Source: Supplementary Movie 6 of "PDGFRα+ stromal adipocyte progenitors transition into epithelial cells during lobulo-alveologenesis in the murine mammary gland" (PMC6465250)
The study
The authors use Cre reporter mice to follow mammary stromal cells that express the receptor PDGFRα, and their progeny, and test how these cells relate to the epithelium and respond to hormones and to PDGFCC, a PDGFRα ligand.

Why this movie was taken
It is the untreated side of a co-culture test; a companion movie shows PDGFCC treatment. Sorted GFP+ stromal cells (green; called fibroblasts in the movie legend) from PdgfraCre R26mTmG mammary glands were grown with organoids formed from sorted tdTomato+ epithelial cells (red) from Cre-negative R26mTmG glands, on a thin layer of Matrigel. After 4 days, vehicle only (4 mM HCl + 0.1% BSA) was added and the culture was imaged live with a 20x objective. Single panel, both colours overlaid. Imaging ran overnight, about 12 h; the frame interval is not stated, and no clock or scale bar is visible in the first and last frames.

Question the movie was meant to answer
Without added PDGFCC, how do the green stromal cells behave over time relative to the red epithelial organoids?

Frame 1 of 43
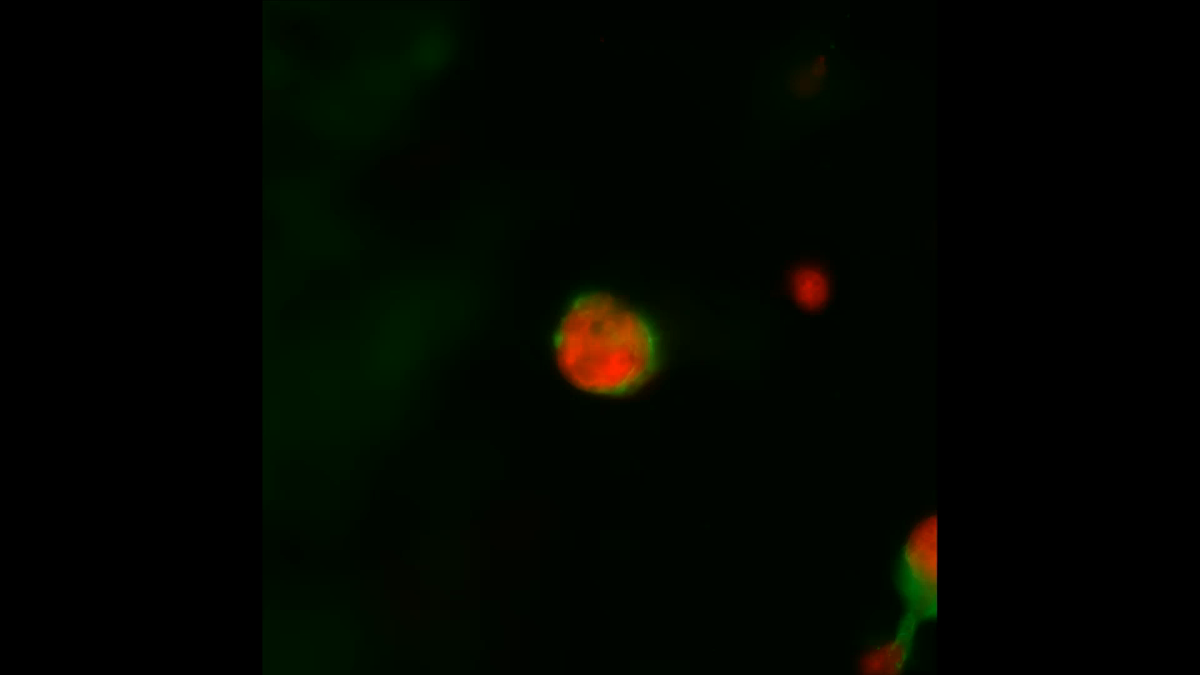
The culture rebuilds a simplified mammary gland from two sorted parts: tdTomato+ epithelial cells gathered into organoids, and GFP+ stromal cells on the same thin Matrigel layer. In R26mTmG cells, Cre permanently swaps membrane tdTomato for membrane GFP, so GFP records a history of PdgfraCre activity rather than current PDGFRα level. The epithelium carries no Cre, so a GFP+ cell at an organoid should come from the added stroma. In the gland, fibroblasts surround the epithelium and supply matrix and growth factors. PDGFCC can activate PDGFRα and, in many mesenchymal cells, promotes migration and proliferation; with vehicle only, this movie tests what the stroma does without that added ligand.

After four days together, stromal cells already touch the epithelium. They form a thin, patchy GFP+ sheath around the compact, rounded central organoid, thickest along one flank. Near the edge of the field, stromal cells cap a second organoid and stretch a strand to a smaller epithelial cluster, probably adhering to both. Another small cluster has no visible stroma. Faint GFP haze elsewhere probably comes from out-of-focus stromal cells. GFP overlapping the organoid cannot yet be read as stromal entry, because widefield light mixes cells above, below and inside it.

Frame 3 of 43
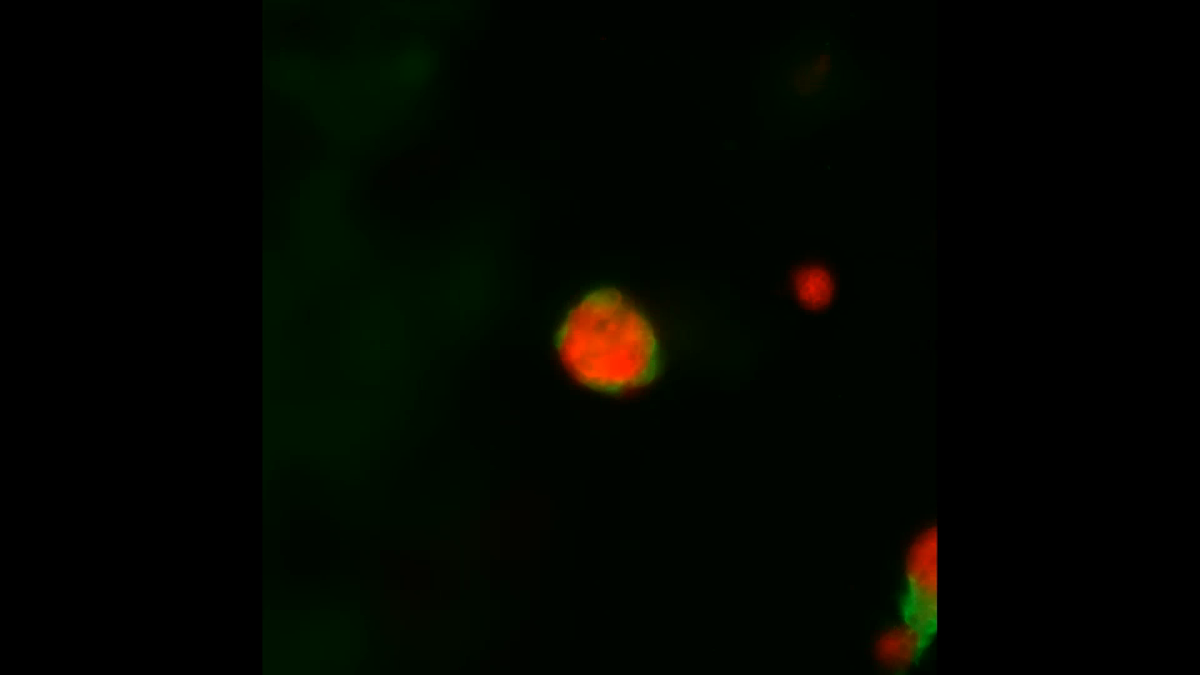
The stromal cells between the two epithelial bodies near the field edge are shortening their bridge and drawing the epithelium together. The thin strand thickens and then gathers into a compact, ruffled GFP+ mass, while the larger organoid and the small cluster move toward each other. Their opposite movements cannot be stage drift, and they strengthen the earlier guess that the stroma adheres to both. Actomyosin contraction is the likely motor; in other mammary co-cultures, fibroblasts that touch organoids need myosin II activity to shape them (PMC10805323). Epithelial migration or shifts in the soft Matrigel could contribute. The unattached cluster barely moves. This happens without added PDGFCC, so baseline stromal motility and probable traction do not need that treatment.

On the central organoid, the stromal sheath is rearranging: GFP on the thick flank shifts lower and bunches up. At the top pole the epithelium itself rounds out into a bulge, outlined by tdTomato, with GFP+ stroma lying over it. The tdTomato pattern turns only a few degrees, toward the thick flank and then the lower pole, so slight rotation may contribute alongside crawling. Nothing yet shows stromal entry.

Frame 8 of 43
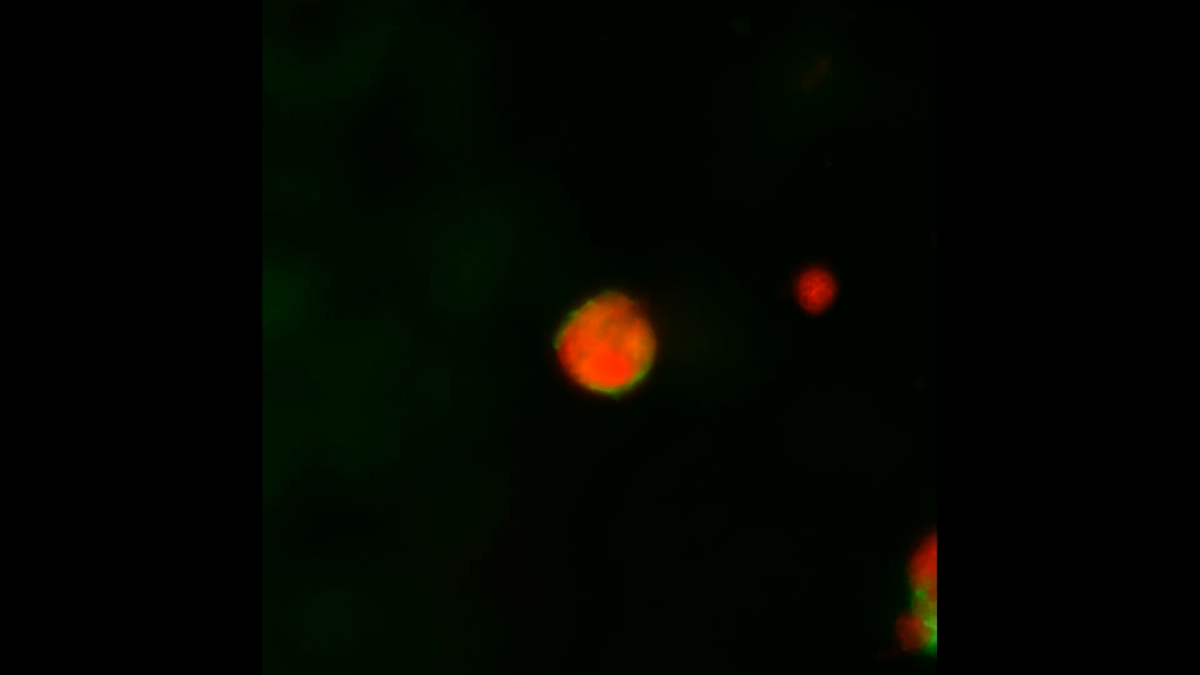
The stromal cells keep pulling the two epithelial bodies near the field edge together. The small cluster has closed most of the remaining gap to the larger organoid, and the GFP+ mass is now squeezed between and behind them as the group shifts toward the field edge. The unattached cluster hardly moves, which still favours local traction through stromal attachments over general drift. Epithelial fusion cannot be judged, because GFP+ cells still lie at the junction.

The central organoid rotates as its outline becomes rounder. Its tdTomato pattern turns by roughly 15 degrees, carrying the thick flank toward the lower pole, and the stromal sheath turns the same way. The epithelial bulge at the top pole sinks into the contour. GFP thins on the thick flank and builds up along the lower pole, more than that turn alone would give, so the GFP+ cells are probably also crawling or spreading over the epithelium; a focus change could add to the thinning. Epithelial motility or stromal traction could drive the rotation. Mixed GFP and tdTomato signal across the organoid's face fits cells lying over it, so stromal entry remains unproven. The distant GFP haze also redistributes, suggesting that out-of-focus stroma is moving, but no cell can be followed toward an organoid.

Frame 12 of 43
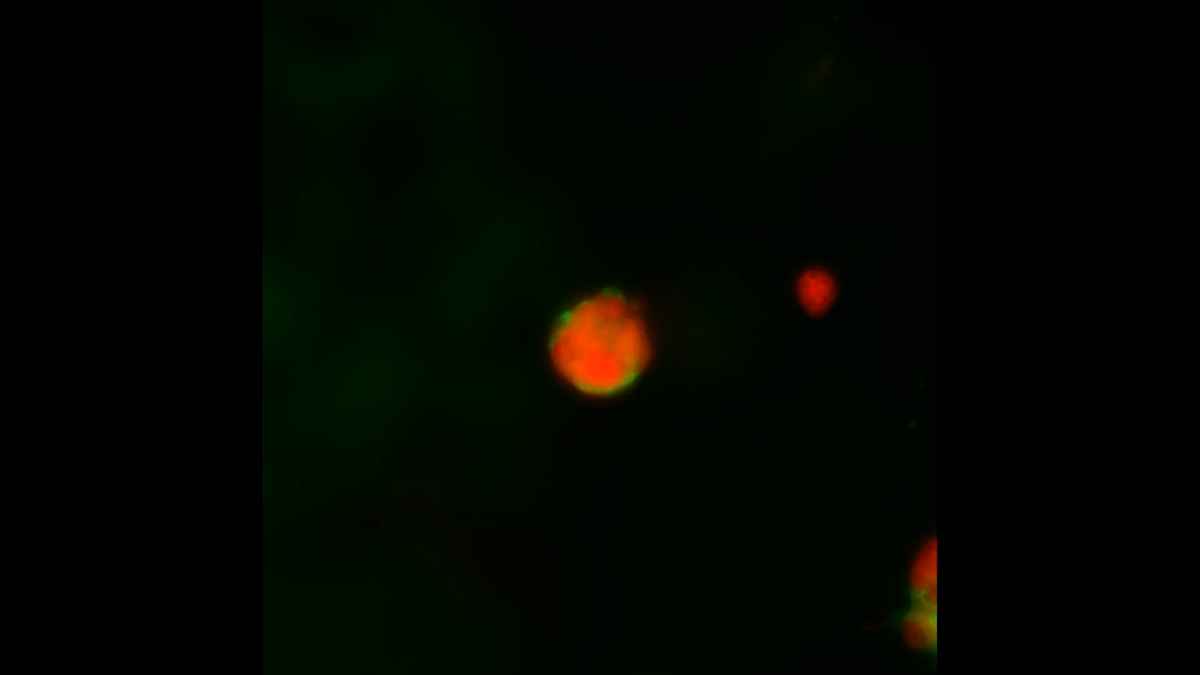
The stromal cells on the central organoid stop flattening and bunch up again in places. A GFP+ bump grows steadily on the upper flank and another rises at the top pole, while the crescent along the lower pole brightens and thickens, most of all toward the formerly thick flank. The epithelium beneath keeps the same pattern of bright and dim tdTomato regions, so the earlier rotation has stopped and explains little of this interval. The stromal cells are probably contracting or extending protrusions locally, so the spreading seen earlier looks like a reversible shape change. The bumps stay on the surface and give no evidence of entry.

The central organoid also shifts slightly toward the side with the flank bump, while the unattached cluster stays nearly still. Stromal traction could move it, but so could epithelial motility or Matrigel deformation.

Near the field edge, the small cluster moves a little farther inward against the larger organoid. GFP+ stroma still lies at their junction and sends a short process outward. A faint tdTomato+ strand or fragment lies just beyond that process, possibly an epithelial protrusion or a piece left behind as the cluster moved. The epithelial bodies are close but not demonstrably fused.

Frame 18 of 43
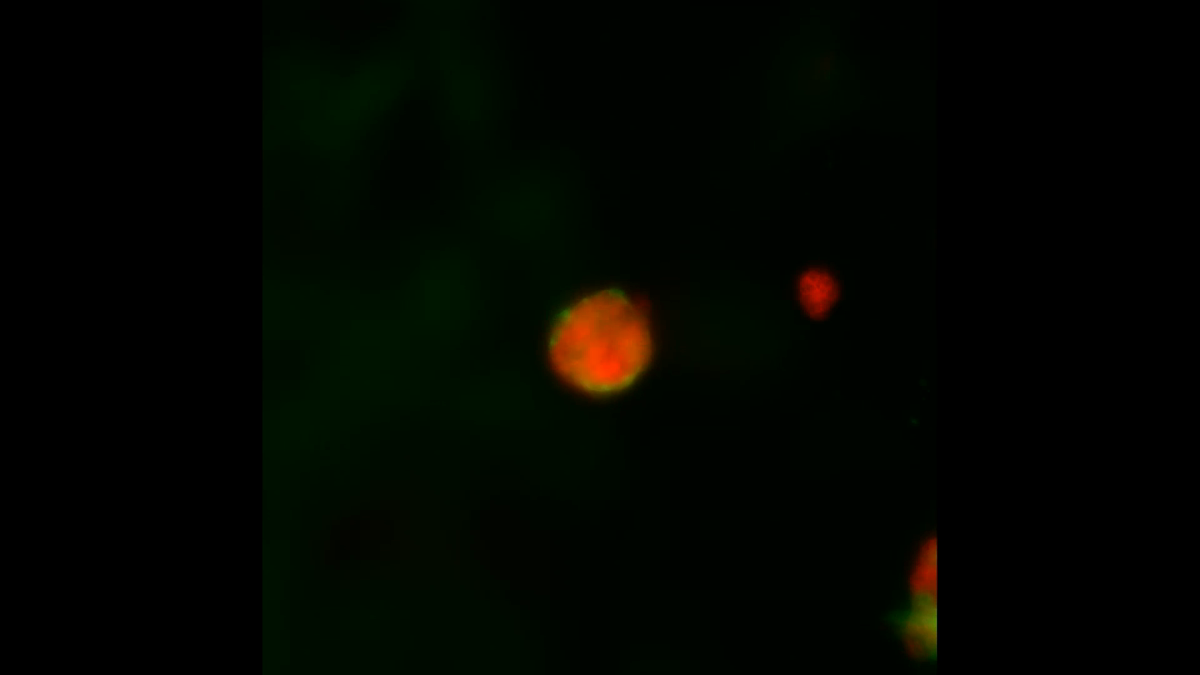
The stromal cells on the central organoid flatten again: the bump on the upper flank shrinks gradually into the contour after an early peak, and the GFP+ cap at the top pole becomes a thin crescent. This supports reversible shape change, probably through alternating protrusion, contraction and respreading, while the cells stay adherent. A small tdTomato+ bulge becomes clearer beside the top pole, perhaps an epithelial cell protruding or loosening. Across the organoid's face tdTomato and GFP dim together, which fits bleaching or a small focus change and gives no sign of stroma accumulating inside; entry remains unproven.

Near the field edge, the stromal cells extend their outward process by nearly the width of the small cluster, toward the faint tdTomato+ fragment, then draw it back into a shorter, broader one. The fragment moves back with it and is lost to view, so the process may have touched and pulled it, though the signal is too faint to be sure. GFP now covers more of the small cluster, so stroma probably spreads over it, while the two epithelial bodies stay close.

Away from the organoid, an elongated GFP haze resolves into two rounded patches. Two out-of-focus stromal cells may be separating, or one may have divided; neither reaches the epithelium.

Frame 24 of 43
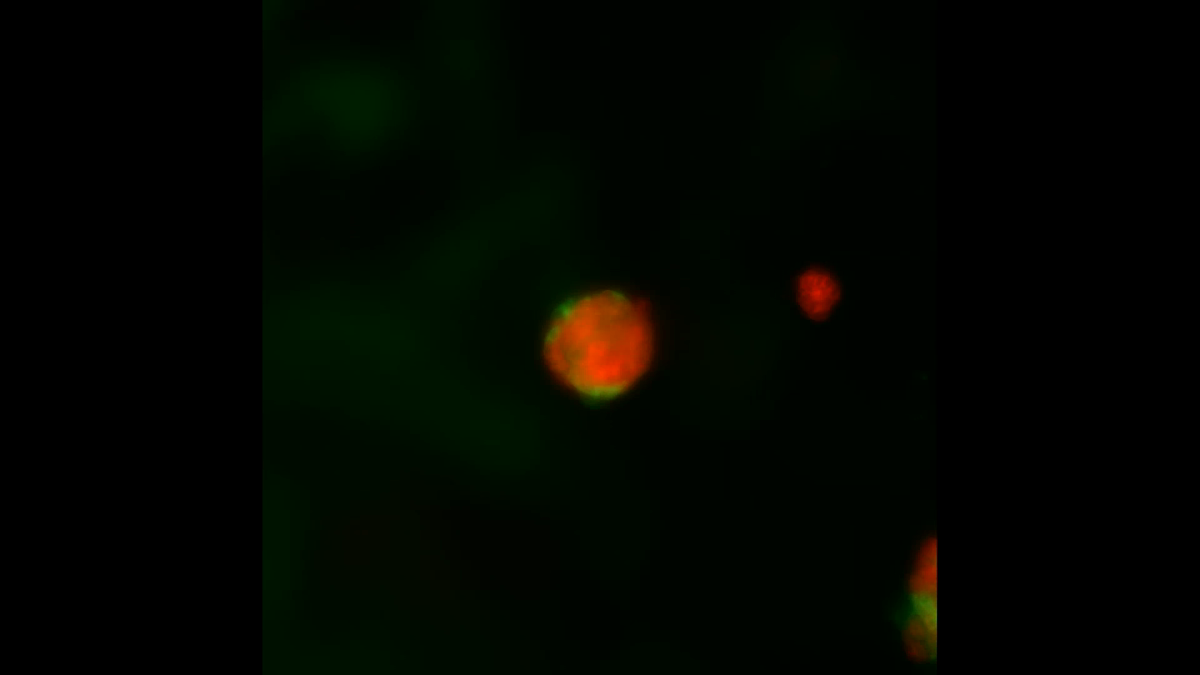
The stromal cells on the central organoid contract into denser patches without leaving it. GFP gathers again on the upper flank, while the thin crescent at the lower pole shortens and thickens into a cap that bulges outward late in the interval. The crescent draws in mainly from the flank that carried the thickest sheath at the start, leaving that flank almost free of stroma. Because the tdTomato pattern stays in register, local stromal shape change explains this better than organoid rotation. The small epithelial bulge persists without detaching, and nothing shows stromal entry. The organoid's outline widens by about 6% in area, through growth, flattening or a focus change.

Near the field edge, the stroma draws in its outward process and concentrates at the junction, exposing more tdTomato on the small cluster; its earlier spread over that cluster was therefore at least partly reversible. The unattached cluster stays put and gains no visible in-focus stroma.

Out-of-focus stromal cells elongate into broad bands, one reaching closer to the central organoid's lower flank, probably by migration or spreading, though contact cannot be shown at this depth. A fainter patch on the opposite side drifts away from the organoid toward the unattached cluster. The two patches noted earlier blend into one band again, weakening the suggestion of division.

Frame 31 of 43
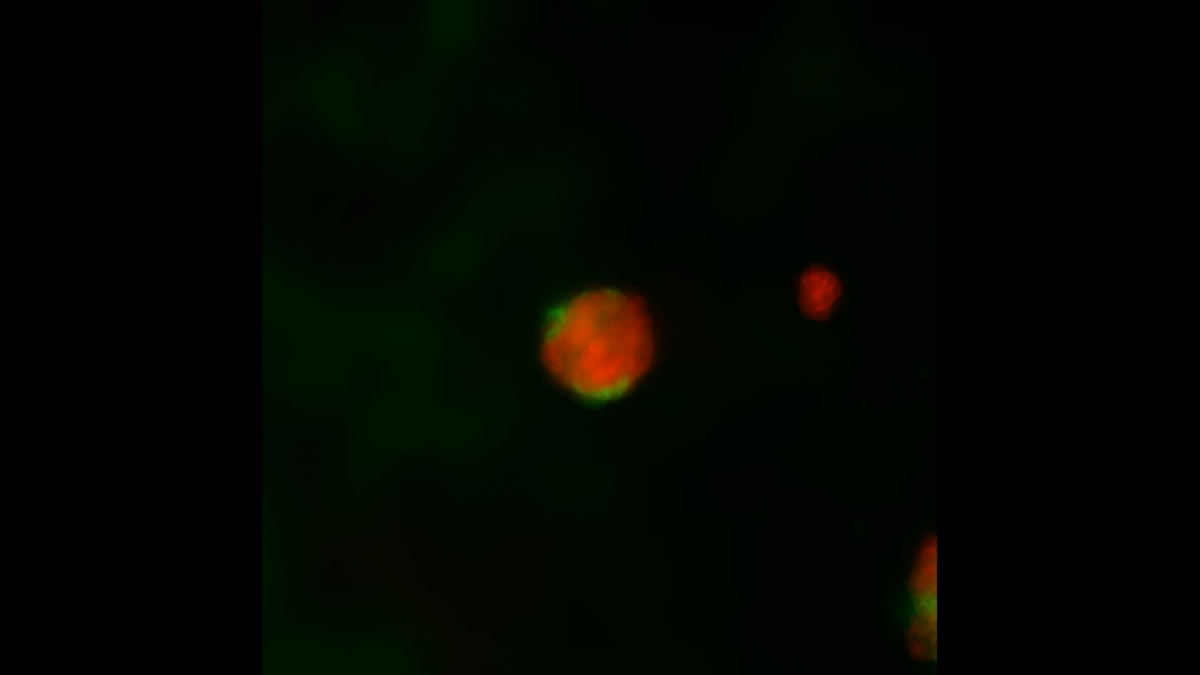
The stromal cells on the central organoid keep remodelling their edges while remaining anchored to the epithelium. On the upper flank, the GFP+ cell slowly gathers, pushes a short, pointed protrusion off the surface late in the interval, then partly draws it in, leaving a hooked, two-ended mass. This is probably actin-driven probing followed by contraction. At the lower pole, the cap extends along the surface away from that flank, probably by local spreading, and has begun to draw back by the end; the tdTomato pattern stays in register, which argues against whole-organoid rotation. The small epithelial bulge becomes less distinct mainly because the contour beside it fills out; it still projects slightly, so it neither detaches nor clearly retracts. Stromal entry is still not shown.

The out-of-focus stromal band that had approached the lower flank shortens and pulls back, so that approach did not become visible recruitment. Near the field edge, stroma remains at the epithelial junction with less outward projection. Without added PDGFCC, the stroma is motile, but its protrusions and spreading bring no clear new coverage.

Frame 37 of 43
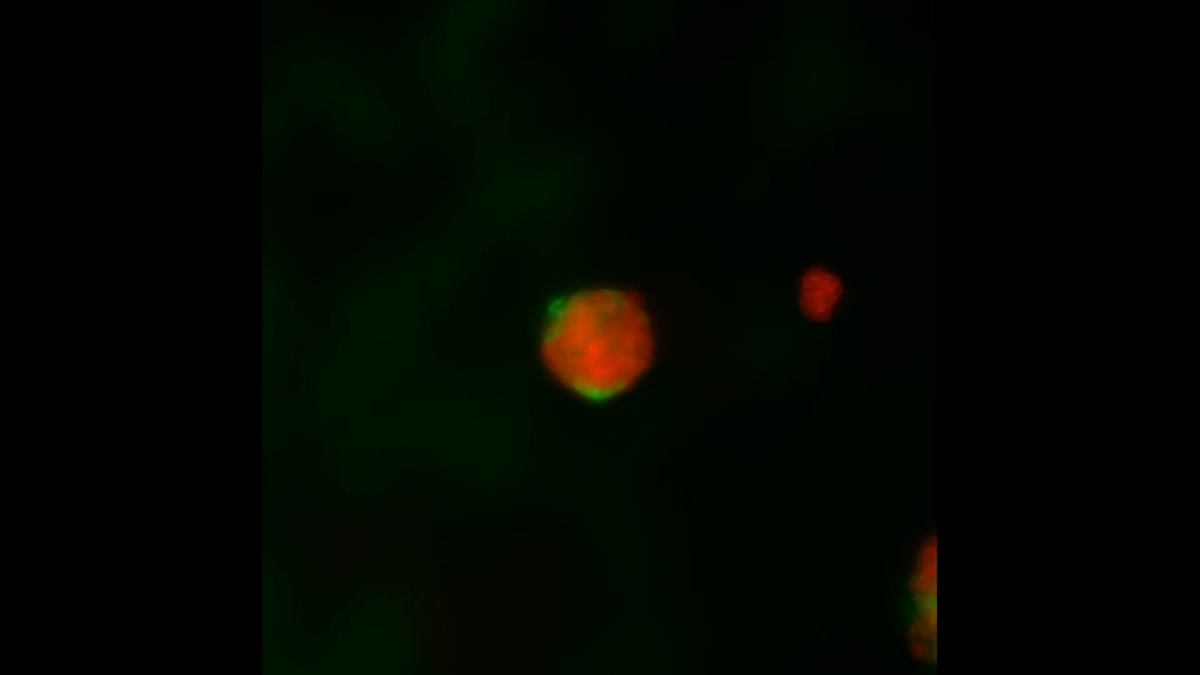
The stromal cells on the central organoid are drawing inward and moving part of their mass off the epithelial surface while staying attached. On the upper flank, the GFP+ cell shifts gradually toward the top pole and narrows into a projecting knob, with a fainter strip left along the contour. By the end, the membrane GFP outlines a darker centre, which fits a rounded cell body or large bleb, or a folded protrusion. At the lower pole, the cap retracts from the side it had just spread along and becomes a short, compact crescent, so that spreading was also temporary. Contraction and weakened adhesion probably drive both changes, though a focus shift could contribute.

Beyond the upper flank, an out-of-focus stromal cell or group extends into a long band, then shortens into a broader patch without visibly contacting the organoid. Another out-of-focus patch advances again toward the lower flank after its earlier withdrawal, still without demonstrable contact. The junction near the field edge keeps its stroma, and the unattached cluster still has none in focus. Without added PDGFCC, motility continues with no demonstrated recruitment or entry.

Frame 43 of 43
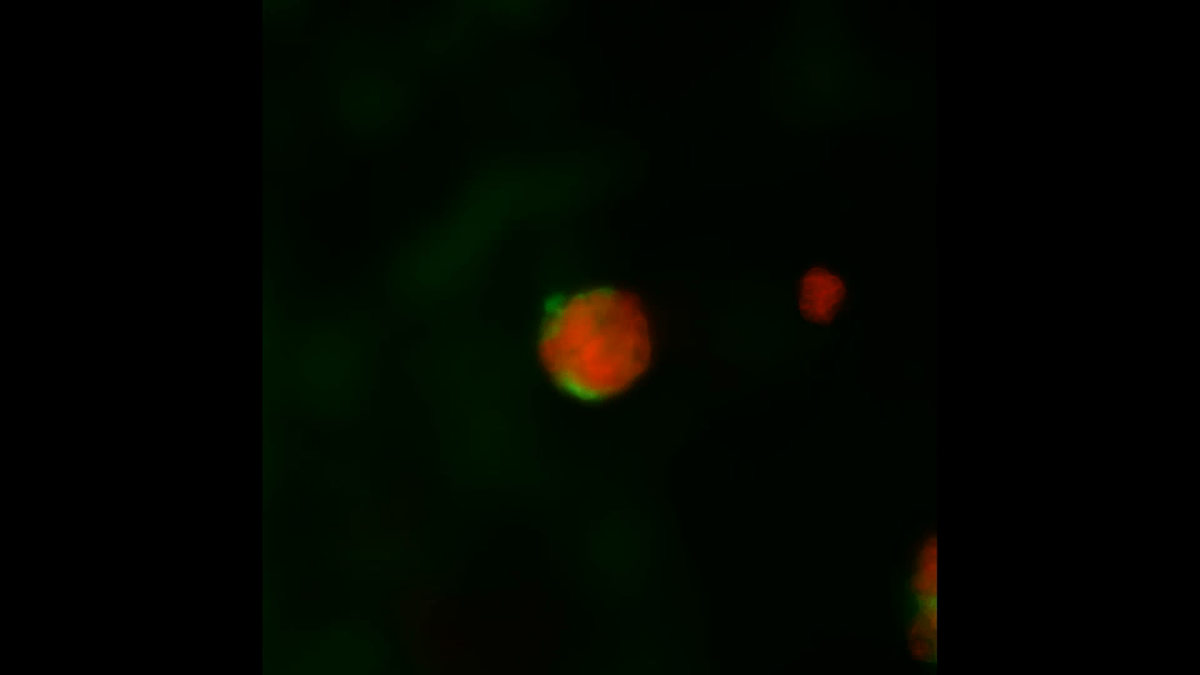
The stromal cells on the central organoid keep reshaping without leaving it or gaining clear coverage. At the lower pole, the GFP+ crescent slides toward the upper-flank side, opposite to its earlier spread. Its leading end advances while its trailing end withdraws by a similar amount, roughly 15 degrees around the contour, so the crescent relocates without clearly lengthening. The epithelial pattern turns only about 3 degrees the same way, so crawling by the stromal cell probably dominates. The upper-flank knob persists, but its dark centre soon fills in. A fold closing, a bleb collapsing or a small focus change could do this, so the hollow outline was not firm evidence of a rounded cell body.

Out-of-focus stroma beyond that flank stretches from a patch into a long oblique band, showing continued motility without visible contact. Stroma remains at the edge junction, and the unattached cluster still has none in focus. Overall, without added PDGFCC, stromal cells stay motile and surface-associated, and early traction probably draws epithelial bodies together, but this movie demonstrates neither recruitment from the surroundings nor entry into an organoid.

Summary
Sorted PdgfraCre-lineage stromal cells, marked by membrane GFP, share thin Matrigel with tdTomato+ epithelial organoids. They adhere to the epithelium, probably pull on it through actomyosin, and keep changing shape. Every fifth frame repeats the one before, leaving about 35 distinct images; times assume these are evenly spaced across about 12 h (roughly 21 min apart).

At the start, after four days of co-culture, stroma partly ensheathes the central organoid and bridges two epithelial bodies near the field edge. By about 0.7 h (frame 3) the bridge shortens into a compact mass, and by about 2 h (frame 8) the two bodies nearly touch; they stay together afterwards. Over the same 2 h the central organoid rotates by about 20 degrees, then largely stops. Its GFP+ cells flatten by 2 h, bunch up near 3 h, flatten again near 5 h, and by about 6.7 h (frame 24) have left the originally thick flank nearly bare while gathering at the upper flank and lower pole. From 10 to 12 h a knob projects from the upper flank while the lower crescent slides around the surface. Out-of-focus stroma changes shape throughout. The unattached cluster never gains visible in-focus stroma, although a faint out-of-focus patch drifts toward it.

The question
Partly answered. Without added PDGFCC, stromal cells already touching epithelium remain motile and attached at its surface. They crawl, protrude and contract (frames 1, 8, 18, 31 and 43), and probably draw neighbouring epithelial bodies together (frames 1 to 8). The central organoid ends with separate GFP+ patches: strong GFP lines about half its contour at the start and about a third at the end. Out-of-focus stroma twice approaches its lower flank (frames 24 and 37 to 39), but no surrounding stromal cell is seen joining it, and the isolated cluster stays bare in focus (frame 43).

No entry is demonstrated, and GFP over the organoid's face does not build up by the end, but entry cannot be excluded: widefield overlap does not separate cells above, below or inside the epithelium. One complete organoid is a small sample. In the companion PDGFCC movie, GFP+ patches lie between or over the lobes of an organoid that is irregular from its first frame, so one pair of organoids cannot isolate the ligand's effect.

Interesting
1. The stromal bridge shortens as two epithelial bodies converge (frames 1 to 8). Stroma may help assemble epithelium mechanically; in other mammary co-cultures, fibroblast contact and contractility are needed for fibroblast-induced branching (PMC10805323). I am fairly confident of the convergence and moderately confident of stromal traction. Cutting the bridge by laser or inhibiting myosin II, with beads in the Matrigel to map force, would test it.

2. The main GFP+ signal travels around the central organoid, from one flank (frame 1) through the lower pole (frames 8 to 31) toward the opposite side (frame 43). Early rotation of about 20 degrees carries it part of the way, but later the tdTomato pattern hardly turns while the crescent still moves, which suggests net crawling. Confidence is moderate, because one cell cannot be followed throughout. Sparse nuclear labelling and confocal tracking would distinguish crawling from rotation or cell exchange.

3. The central organoid's outline enlarges by about a quarter in area, mostly by frame 31, while its stromal cover becomes patchier. The unattached cluster's outline also enlarges, so touching stroma may not be required. This could be growth, flattening or a focus change, since the cluster's edge also sharpens; confidence in growth is low. Three-dimensional volume imaging with EdU, comparing organoids with and without stroma, would separate these.

